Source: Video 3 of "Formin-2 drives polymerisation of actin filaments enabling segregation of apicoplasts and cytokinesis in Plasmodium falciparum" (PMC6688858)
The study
The authors express a fluorescent actin sensor in the malaria parasite Plasmodium falciparum, growing inside human red blood cells in culture, and use drugs and conditional gene deletion to study filamentous actin (F-actin).

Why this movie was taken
It is part of testing the sensor in live asexual blood-stage parasites (exact stage not stated for this movie). Green is CB-EME, an actin-binding nanobody (chromobody) fused to emerald fluorescent protein, made to report F-actin; greyscale is brightfield. Left column CB-EME, right column brightfield. Rows: top, DMSO (control); middle, cytochalasin-D, a drug that destabilises actin filaments; bottom, jasplakinolide (JAS), a drug that inhibits filament depolymerisation. The text gives drug treatment as 30 min at 1 µM. Live fluorescence microscopy; the methods give 1 s intervals for such imaging. The printed clock, in the bottom right panel, runs from 0 to 60 s; whether it applies equally to all rows is not stated. Scale bars 5 µm.

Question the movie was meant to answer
How is the CB-EME signal distributed in the parasite, does it change over time, and does either drug alter it?

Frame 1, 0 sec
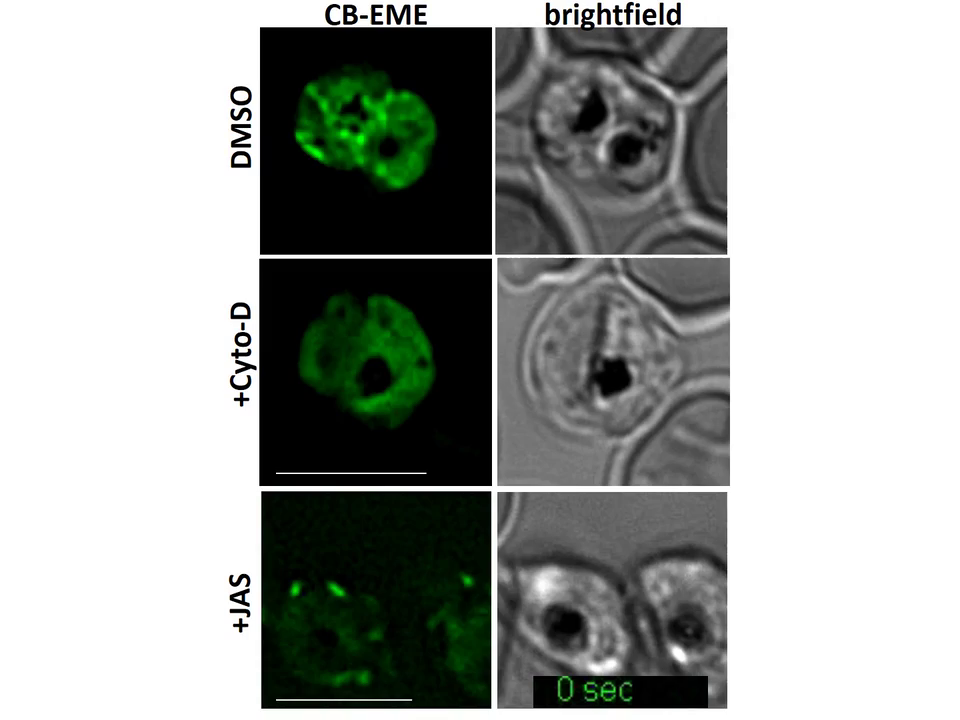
Each parasite here lives inside a human red cell, enclosed in a vacuole, and digests haemoglobin in a food vacuole where the freed haem crystallises as haemozoin, the dark clump in brightfield. Apicomplexan actin is known from other work to form short, unstable filaments (PMC3188518), with most Plasmodium actin kept as monomers (PMC3302767). CB-EME binds filaments but also floats free in the cytosol, so local concentrations above the diffuse signal are the candidate F-actin. The drugs test this: cytochalasin-D should dissolve such structures, and jasplakinolide should preserve them.

In DMSO, two pigment clumps in one red cell suggest two parasites. CB-EME gathers into bright patches and short strands at their edges and around the dark, sensor-free food vacuole, as expected if filaments form there. In cytochalasin-D, the sensor is smoother, sparing the food vacuole and a few small compartments, which fits loss of most filaments and release of the probe. One straight band nevertheless flanks the food vacuole, about 1.5 times as bright as the cytosol around it; it could be leftover F-actin or cytosol squeezed beside the vacuole. In jasplakinolide, a few compact foci sit at the parasite periphery over a dim cytosol, probably stabilised filaments that have collected sensor, though expression or display scaling could also dim the cytosol. The treatments precede filming, so these are already drug-adapted states; whether the structures move or turn over needs later frames.

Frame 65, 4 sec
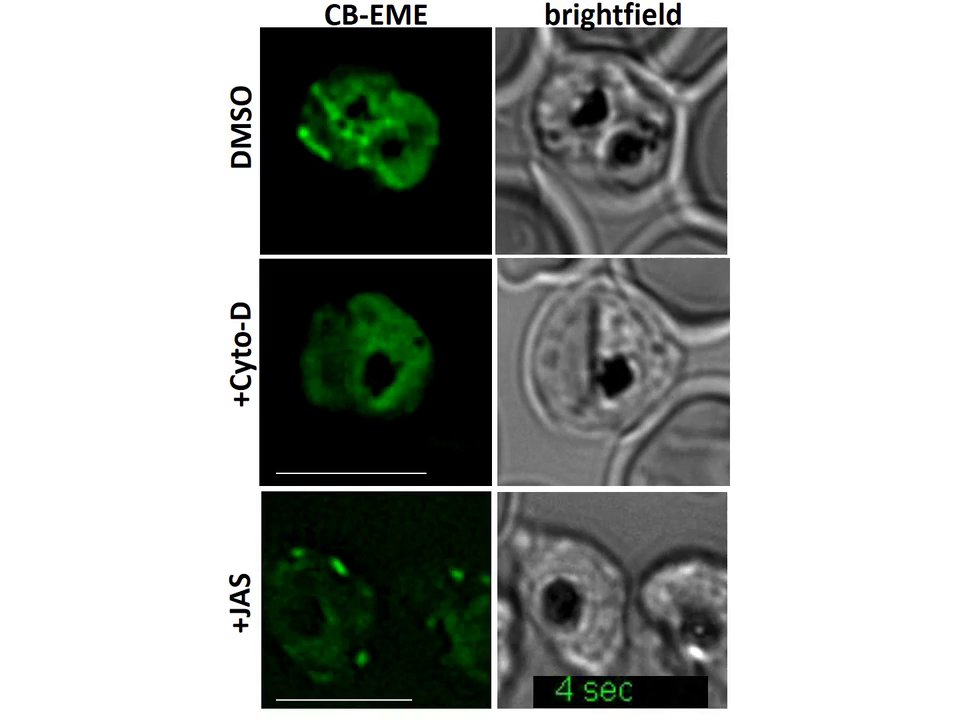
In the control parasites, the CB-EME-labelled network rearranges within seconds without dispersing. Near one edge, a row of separate patches becomes a longer, straighter strand that persists over several frames, and the nearby edge patch also lengthens, while the sensor stays concentrated around the food vacuoles. Filaments growing, bundling or sliding could produce this, as could an existing filament tilting into the focal plane, so it is not yet proof of polymerisation.

The cytochalasin-D parasite builds no comparable network, but its straight band beside the food vacuole persists, about 1.6 µm long and still roughly 1.4 times the surrounding cytosol. It stands out best at 1 s, when brightfield shows a refractile line beside the pigment, so it may mark a leftover filament bundle or a thin layer of cytosol next to the vacuole.

In jasplakinolide, the foci stay compact. The two upper ones travel with the parasite as the host cell shifts and changes shape, the pigment moving the same way, so most of their displacement is carriage by the cell. Another focus sharpens along the lower flank, perhaps by refocusing. From about 3 s a short strand also shows along the food vacuole, dimmer than the foci but more than twice the cytosolic level, so stabilised F-actin is probably not confined to the periphery.

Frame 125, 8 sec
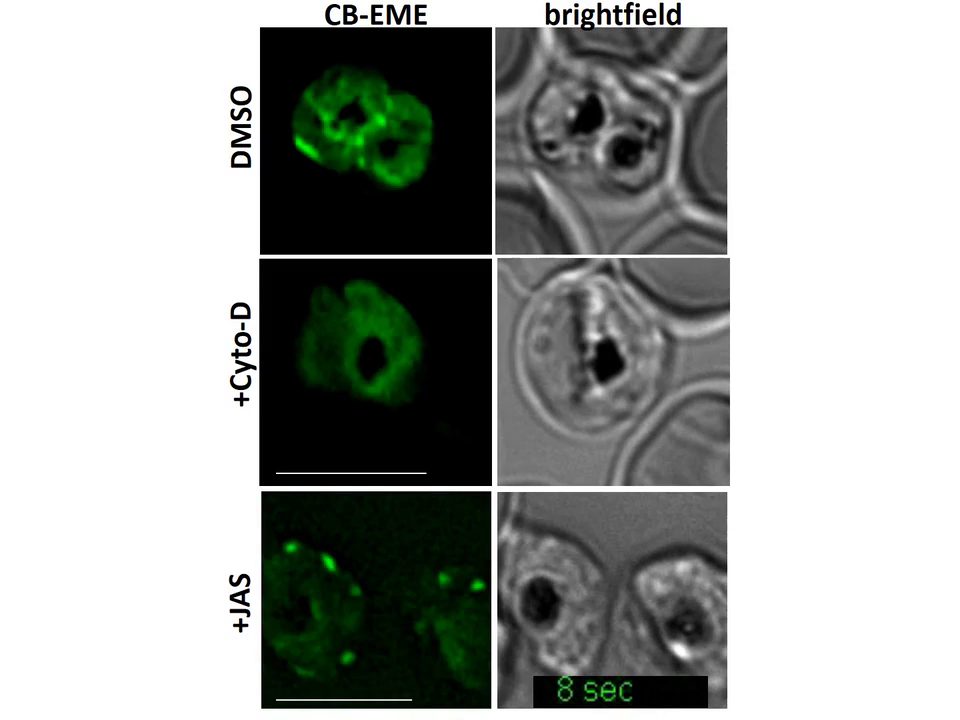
In the control, the CB-EME-labelled structures keep remodelling, and individual structures behave differently. The long inner strand stays recognisable for a second or two, then loses its sharp, continuous outline. The elongated signal at the nearby edge contracts into a short, thick bar, while bright knots stand out between the food vacuoles and along the far rim of the second parasite. Filaments breaking up, bundling or moving would fit, but the cells shift too, so tilting out of focus could explain the strand's loss. That strand was therefore a passing arrangement rather than a fixed fibre.

In cytochalasin-D, the parasite and its pigment shift, and a small sensor-free compartment at its edge fades from view, probably by leaving focus. The band beside the food vacuole softens abruptly at 6 s, as the host cell's outline narrows, and is still weak at 8 s; a change of orientation explains this more simply than filament loss.

In jasplakinolide, the main foci remain compact and keep roughly their spacing as the host cells move, and the strand beside the food vacuole keeps its place relative to them. A weak focus becomes clearer on one flank, and a neighbouring cell's edge focus brightens, but focus or drift into view could account for both.

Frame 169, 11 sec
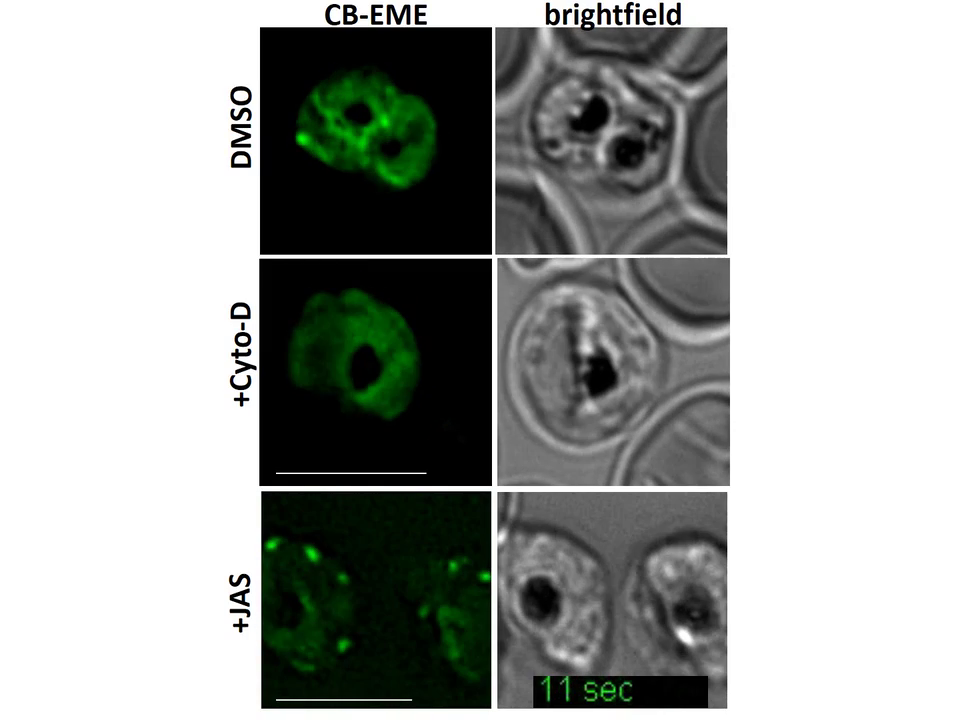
In the control, CB-EME-labelled structures keep turning over while the parasites barely move. The thick bar at one parasite's edge shrinks step by step to a compact spot at one end, leaving only a dimmer trail along the rim. Nearby, a mesh of strands around that parasite's food vacuole grows more distinct. Because the pigment hardly shifts, filament loss or rearrangement is a better explanation than carriage, although a tilt in depth remains possible.

Jasplakinolide-treated parasites behave differently. Four peripheral foci in one cell keep almost the same spacing while sweeping together around the edge, and the pigment near the centre scarcely moves. The strand beside the food vacuole shifts with them, so the parasite is probably rotating and sliding slightly with its F-actin held fixed, rather than each focus travelling independently. In the neighbour, the foci shift along with the host cell. Stabilised filaments anchored at or near the periphery would explain this, but the anchorage is inferred.

In cytochalasin-D, the band beside the food vacuole sharpens again, at unchanged slant and length, as the host cell and pigment drift. It therefore had not dissolved at 6 s. Elsewhere the cytosol stays diffuse, and movement produces no new strands or foci.

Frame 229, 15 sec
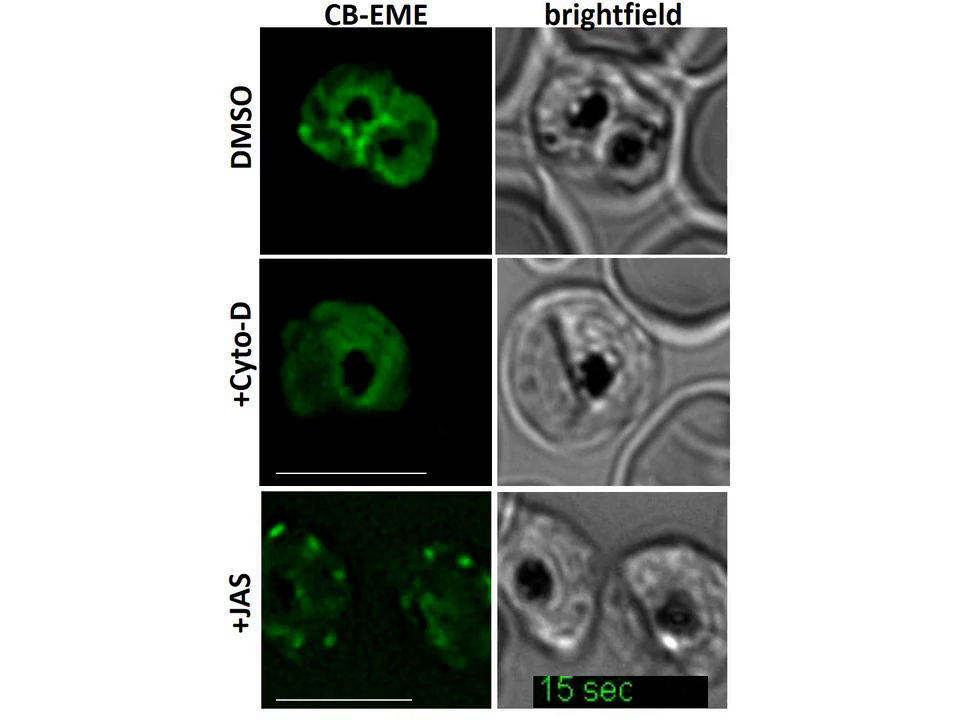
In the control, F-actin redistributes within the parasites rather than simply being lost. As the mesh around the upper food vacuole loses definition, CB-EME gathers into bright knots joined by a short strand in the zone between the two food vacuoles. The far-rim patch of the second parasite dims but stays above the cytosolic level, and the edge spot persists but dims. Both pigment clumps stay nearly still, so local filament assembly, bundling or sliding is likely, though depth changes remain possible.

In jasplakinolide, the right-hand host cell moves toward its neighbour, carrying its pigment and two upper foci the same way. The pair nearly keeps its spacing; one member dims midway and then returns, more consistent with a focus change than with disassembly and regrowth. Their slight rise while the pigment sinks suggests rotation or deformation of the parasite as well. In the left parasite, the strand beside the food vacuole persists.

The cytochalasin-D parasite changes outline and starts to turn in the plane of view at 15 s: the slit-like line beside its pigment and the band beside its food vacuole both lean the same way. The band turning with the cell shows that it is part of the parasite's interior, but not that it is actin.

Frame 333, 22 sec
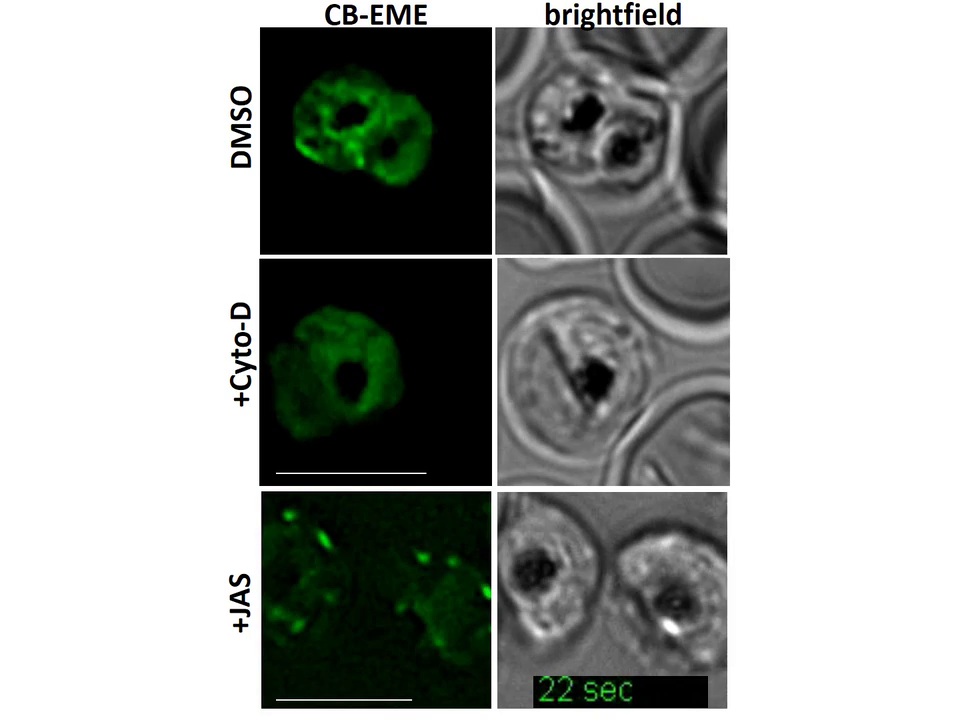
In the control, CB-EME-labelled F-actin first extends between the food vacuoles, then breaks into another arrangement. The central knots join a branched strand reaching across the upper parasite toward its edge for several seconds. By 22 s only separate spots remain there, and the dim edge spot has become a bright bar again. From about 21 s the bar and a nearby strand border a small sensor-free compartment at that edge, where brightfield shows a dark body, probably a vesicle or organelle. Renewed filament assembly or bundling at a favoured site could explain this, but the upper pigment changes shape at the same step, so tilt or focus may contribute.

In jasplakinolide, the left cell's upper foci move toward its neighbour, while the lower pair shifts the opposite way and the strand beside the food vacuole loses its outline at about 21 s. That supports rotation of the whole parasite over independent travel of each focus. Across the gap, the two upper foci stay compact, as a third near the edge of view brightens, perhaps by coming into focus.

The cytochalasin-D parasite completes an in-plane turn by about 17 s, its band having swung roughly 40° since 14 s and the slit beside the pigment about 25–30° the same way. The band keeps its length and contrast through the turn, so it is a lasting structure or layer beside the food vacuole, while the rest of the cytosol stays smooth.

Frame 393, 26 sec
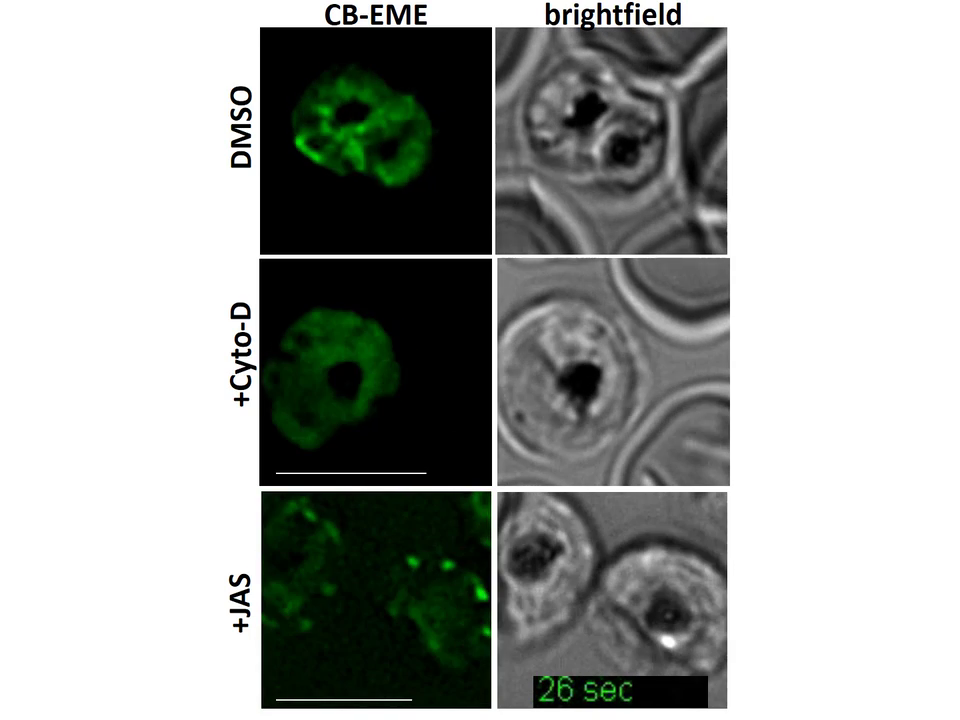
In the control, CB-EME-labelled F-actin gathers again where the two parasites meet. The separate spots left near the upper food vacuole give way to a thick cluster running from the parasite edge into the zone between the food vacuoles. The edge bar does not shrink this time but persists and lengthens a little, still bordering the sensor-free compartment. In the second parasite, the sensor-free space lengthens from the round food vacuole toward dark granules beside its pigment, perhaps neighbouring vesicles or another part of the vacuole entering focus. With both pigment clumps almost still, filaments probably reassemble or bundle repeatedly at these sites, though depth shifts could contribute.

In jasplakinolide, the left cell's upper foci dim within about a second, just as its pigment changes shape and position, then partly return. That timing favours the parasite turning out of focus over filament loss. The neighbour's foci stay compact as its pigment and host cell shift the same way and the two host cells close their gap.

In cytochalasin-D, the dim lobe evens out with the main body and small sensor-free compartments appear near the edge. The band beside the food vacuole, sharp at 23–24 s, softens together with the slit beside the pigment as the host cell drifts, so a tilt probably takes both out of focus.

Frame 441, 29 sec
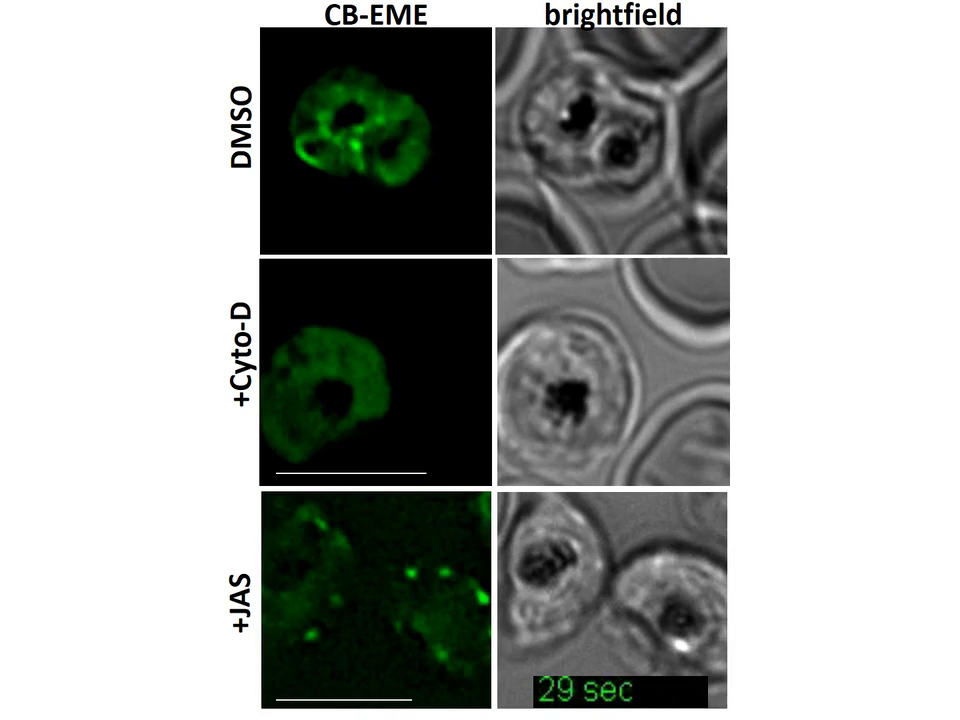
In the control, CB-EME-labelled F-actin strengthens around the small compartment first outlined at the upper parasite's edge at about 21 s. The edge signal brightens along the rim and joins inner strands to form a closed loop by about 28 s, while the thick cluster between the food vacuoles narrows to knots and thin branches. Filaments may be assembling or bundling around a membrane-bound organelle, but its identity is unknown. The upper pigment shifts slightly and the dark body at this site blurs in brightfield at 28–29 s, so a tilt bringing the loop into focus is also possible.

The cytochalasin-D parasite moves within the field and its edge bump smooths away as its pigment looks more ragged, consistent with the cell turning. The band beside its food vacuole fades to the level of the cytosol by 29 s in the same turn, so its loss from view need not mean disassembly. No loop forms around its small sensor-free compartments.

In jasplakinolide, the neighbour's upper pair keeps nearly the same spacing as the host cells shift. The left cell's upper foci brighten, then dim again, while a lower focus brightens; another appears low in the neighbour. These opposing changes, with host-cell deformation, favour rotation through focus over new filament assembly.

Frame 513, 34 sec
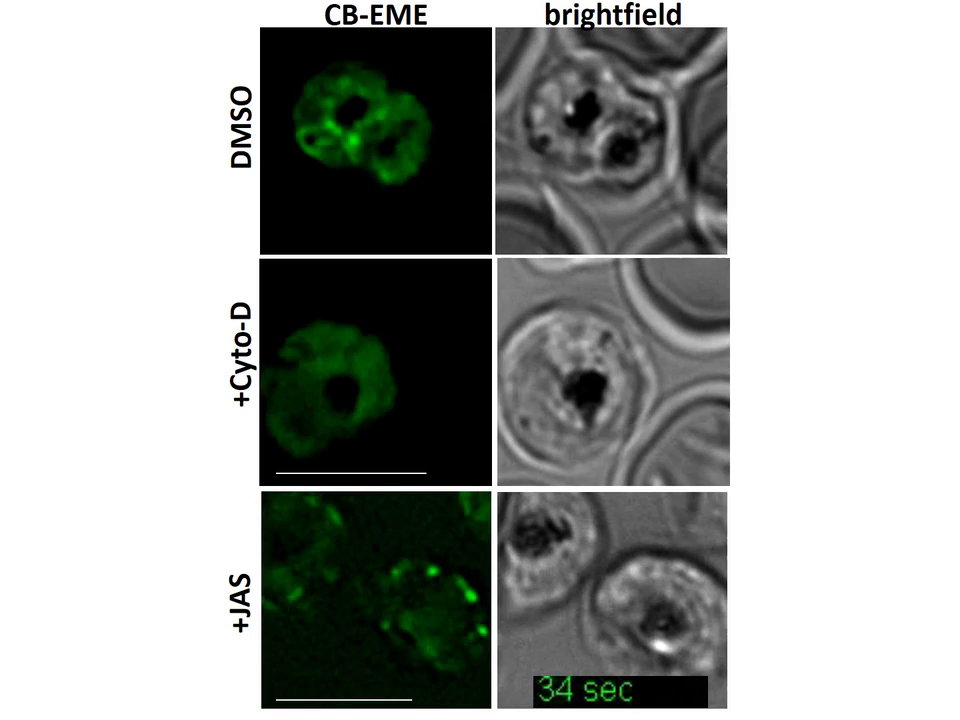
In the control, CB-EME-labelled F-actin draws in around the small compartment at the upper parasite's edge. The loop becomes shorter and thicker and its sensor-free centre shrinks. The dark body seen at this site earlier, blurred at 28–30 s, is distinct again from 31 s, although weaker at 33 s. The compartment is therefore probably a real vesicle or organelle that was there before the loop closed, perhaps carrying haemoglobin or pigment, and its movement through focus could also narrow the loop. The strand running from the central knots to the parasite edge fades as the cleft between the parasites deepens, while the knots between the food vacuoles persist.

In cytochalasin-D, the slit-like line beside the pigment returns at 32–33 s and then weakens, and the dim lobe separates again from the main body. The band beside the food vacuole returns at the same moment, about 1.4 times the cytosol. Its disappearance was thus reversible, which supports tilting over filament loss and regrowth.

In jasplakinolide, the right-hand parasite's foci shift toward its neighbour by nearly the same distance as its pigment, bringing another focus into view and exposing a peripheral row. One member of the upper pair dims and broadens, and the lower focus fades, probably through rotation. The left parasite moves away with its foci.

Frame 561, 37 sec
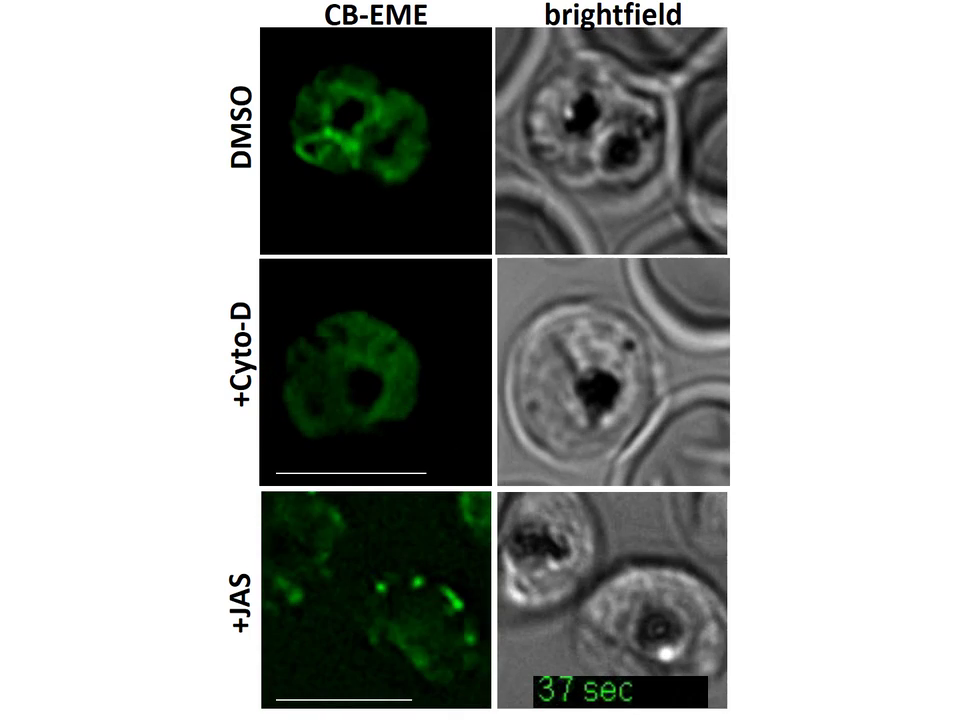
In the control, CB-EME-labelled F-actin opens out again around the edge compartment. The tight loop lengthens into an angular outline and connects with a continuous strand running into the central knots. The dark brightfield body does not follow the loop: it blurs at 35 s, returns at 36 s and blurs again at 37 s, while the sensor-free centre stays open. The compartment thus seems to persist while its body moves in and out of focus. Because both pigment clumps barely move, local filament bundling or sliding is plausible, but small depth shifts could also have changed the apparent loop size, which makes the earlier narrowing weaker evidence that actin was closing in.

In jasplakinolide, the right-hand parasite's peripheral row moves away from the edge of view, nearly keeping its order and spacing. The foci travel farther than the pigment, suggesting rotation or deformation as well as carriage. One focus becomes a short bar and the one nearest the edge of view dims, probably from changed orientation or focus.

The cytochalasin-D parasite draws its dim lobe closer to the main body, consistent with tilting. The band beside its food vacuole is weaker than at 33 s but remains visible, and no new strands or loops form around its small sensor-free compartments.

